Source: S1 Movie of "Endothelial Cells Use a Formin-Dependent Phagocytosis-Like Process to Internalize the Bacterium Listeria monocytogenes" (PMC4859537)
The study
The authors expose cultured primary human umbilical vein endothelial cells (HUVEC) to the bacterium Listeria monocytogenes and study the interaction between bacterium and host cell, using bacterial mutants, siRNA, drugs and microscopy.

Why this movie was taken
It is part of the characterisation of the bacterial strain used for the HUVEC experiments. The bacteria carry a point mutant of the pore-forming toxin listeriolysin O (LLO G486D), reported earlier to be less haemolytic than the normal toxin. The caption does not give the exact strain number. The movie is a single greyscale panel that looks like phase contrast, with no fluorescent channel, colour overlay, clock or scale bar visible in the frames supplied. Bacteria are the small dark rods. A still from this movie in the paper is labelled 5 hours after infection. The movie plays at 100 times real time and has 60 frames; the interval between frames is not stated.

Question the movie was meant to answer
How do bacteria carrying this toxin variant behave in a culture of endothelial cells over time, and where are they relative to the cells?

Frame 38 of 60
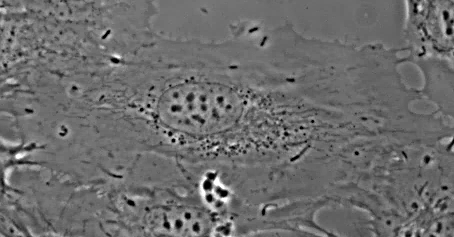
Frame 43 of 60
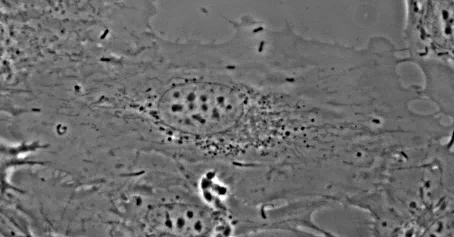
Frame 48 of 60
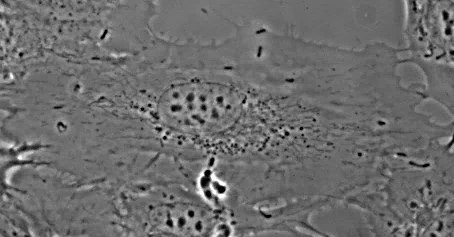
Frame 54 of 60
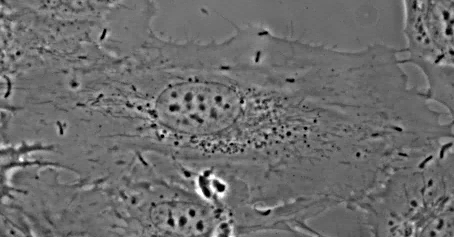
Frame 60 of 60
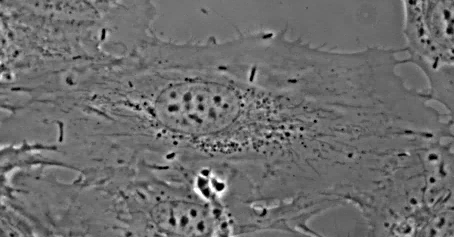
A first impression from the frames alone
The transferred bacterium moves away from the border with no visible tail. After about 25 frames folded at the border, the rod separates from its old protrusion and moves several body lengths into the neighbour, then slows. Tails of comparable rods in the main cell are plain in the same frames, but this one stays slim and bare. A transferred bacterium is known to sit first in a double-membrane vacuole. Tail-less directed movement could be motor-driven transport of that vacuole, cytoplasmic or cortical flow in the neighbour, or weak actin assembly. A less haemolytic toxin could prolong the vacuole stage, which would make this step informative, but no normal-toxin strain is shown.

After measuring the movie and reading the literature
Transferred Listeria trails a streak, then goes bare
One Listeria bacterium passed to a neighbouring endothelial cell moved about 10 µm from the border, trailing a dark streak for about its first ten frames and bare only later, and most other slow bacteria in the same movie (7 of 9 tracks) also glide without a visible tail.

The cause of this movement cannot be tested here: there is no actin, membrane or cytosol marker and no drug. What can be tested is whether the bacterium really travels bare, and whether that is unusual. The first is half right; the second is not.

A single bacterium enters a bright pocket at the border around frames 17-20, turns over, and leaves about frame 38. It runs left for 39 pixels, about 10 µm. The paper's S4 Movie is the same event in register, and its green signal follows the same path.

From frame 40 to 51 a ragged dark streak lies behind it, clearly darker than the strip ahead. The streak stays in place, lengthens as the rod advances, and breaks up at about frame 52. Only then is the rod bare; soon it slows. So 'no visible tail' fails for the first ten or so frames.

Bare gliding is also common. Of nine other slow straight tracks in this movie, seven are no longer than a plain rod and none reaches 18 pixels. One crosses about 59 pixels bare. In S2, four of eight tracks at matching speed are bare, one confirmed by eye over 254 pixels. None of the bacteria I inspected was seen to transfer, so bareness does not mark a post-transfer vacuole.

Several measurements went against my own reading. The streak makes the object 19-32 pixels long, more than any of the nine slow tracks, and it persists about ten frames against two for fast tails. It is therefore more likely protrusion remnant than an ordinary comet tail. Some slow detections do carry long tails, and some fast S2 tracks measure as bare, so low speed alone does not explain missing tails. Bare gliding may have a drive other than actin.

Flow does not explain the early run: neighbouring texture is nearly still, even after correcting a flow method that under-read its control by half. In frames 53-59 nearby texture drifts about as fast as the rod, so flow is possible there.

I lean, at even odds, to weak actin-driven departure with a protrusion remnant behind; release from a stretched tether is the main rival, since the break coincides with a brief acceleration.

The paper shows this transfer and reports vacuole escape and later motility, and its S5 Fig shows actin around bacteria without long tails. Live membrane imaging in HeLa describes protrusion-tail loss and escape. What remains is the detailed path of one release: real, minor, and of a known kind.

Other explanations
1. Release from a stretched protrusion or tether (about 25%). For: streak too long and lasting for a slow-rod tail; its break coincides with the speed burst. Against: about 2 px/frame of steady movement for some 13 frames before the break, away from the attachment, needs a drive. One event.
2. Motor transport, of a vacuole or of the bare bacterium (about 15%). For: bare straight gliding is common, so an actin-independent drive cannot be dismissed. Against its being a transfer-specific vacuole step: bacteria never seen to transfer do the same. No visible vacuole. Nocodazole and membrane tests cannot be run; the actA-reporter green could persist after re-enclosure (inference).
3. Flow in the neighbour (about 10%, last frames only). Against it in frames 40-46: 8 patches read within 0.1 px/frame of zero while the rod moves 1.8. The control failed partly: a known 1.4 px shift was read as 0.65, so values are roughly doubled, still far below the rod. For it in frames 53-59: nearby patches read up to -0.55, roughly -1.1 corrected, like the rod at -1.07 (whole-pixel matching agrees).
4. Mutant toxin prolongs a vacuole stage: cannot tell; no normal-toxin release found.
5. Artefact: rejected for movement; possible for faint tail loss, as the rod's thickness and contrast also change.

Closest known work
Nearest opened: PMC12421892. Live donor and recipient membranes in HeLa; protrusions resolve into double- or single-membrane vacuoles with loss of the protrusion tail, then escape in about 6.4 or 2.5 min; without LLO, slower. Same: tail loss and release into the recipient. Differs: HeLa, full LLO deletion, membrane markers. Left as new here: only the path and streak of one HUVEC release, without markers.
PMC2699634 (opened by keyword): ActA polarity and speed; nothing on transferred bacteria in passages read.
PMC3728924 (opened by keyword, no match).
PMC12165337 (opening of abstract only): Shigella vacuole-like protrusions remain tethered; possible analogue of the streak.
PMC5708623 (opening only): trapping in vacuoles after spread, over days.
PMC10844605 (opening only): dynein in Shigella vacuole escape, other organism and stage.

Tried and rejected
Tail length explained purely by speed: weakened by the tailed slow detections and bare fast S2 tracks, now only a partial argument. Linked tracking in a check yields no fast tracks because its 6 px gate drops them; not a biological result. One slow track in a check (frames 48-60) is the transferred rod itself and is excluded from the 9. Subpixel flow under-read its control by about half. 'Upper parked rod' in a check latched onto the transferred rod; discarded. S2 and S3 tail lengths are automated, one S2 track checked by eye. No direct literature match for motor transport of Listeria spreading vacuoles.

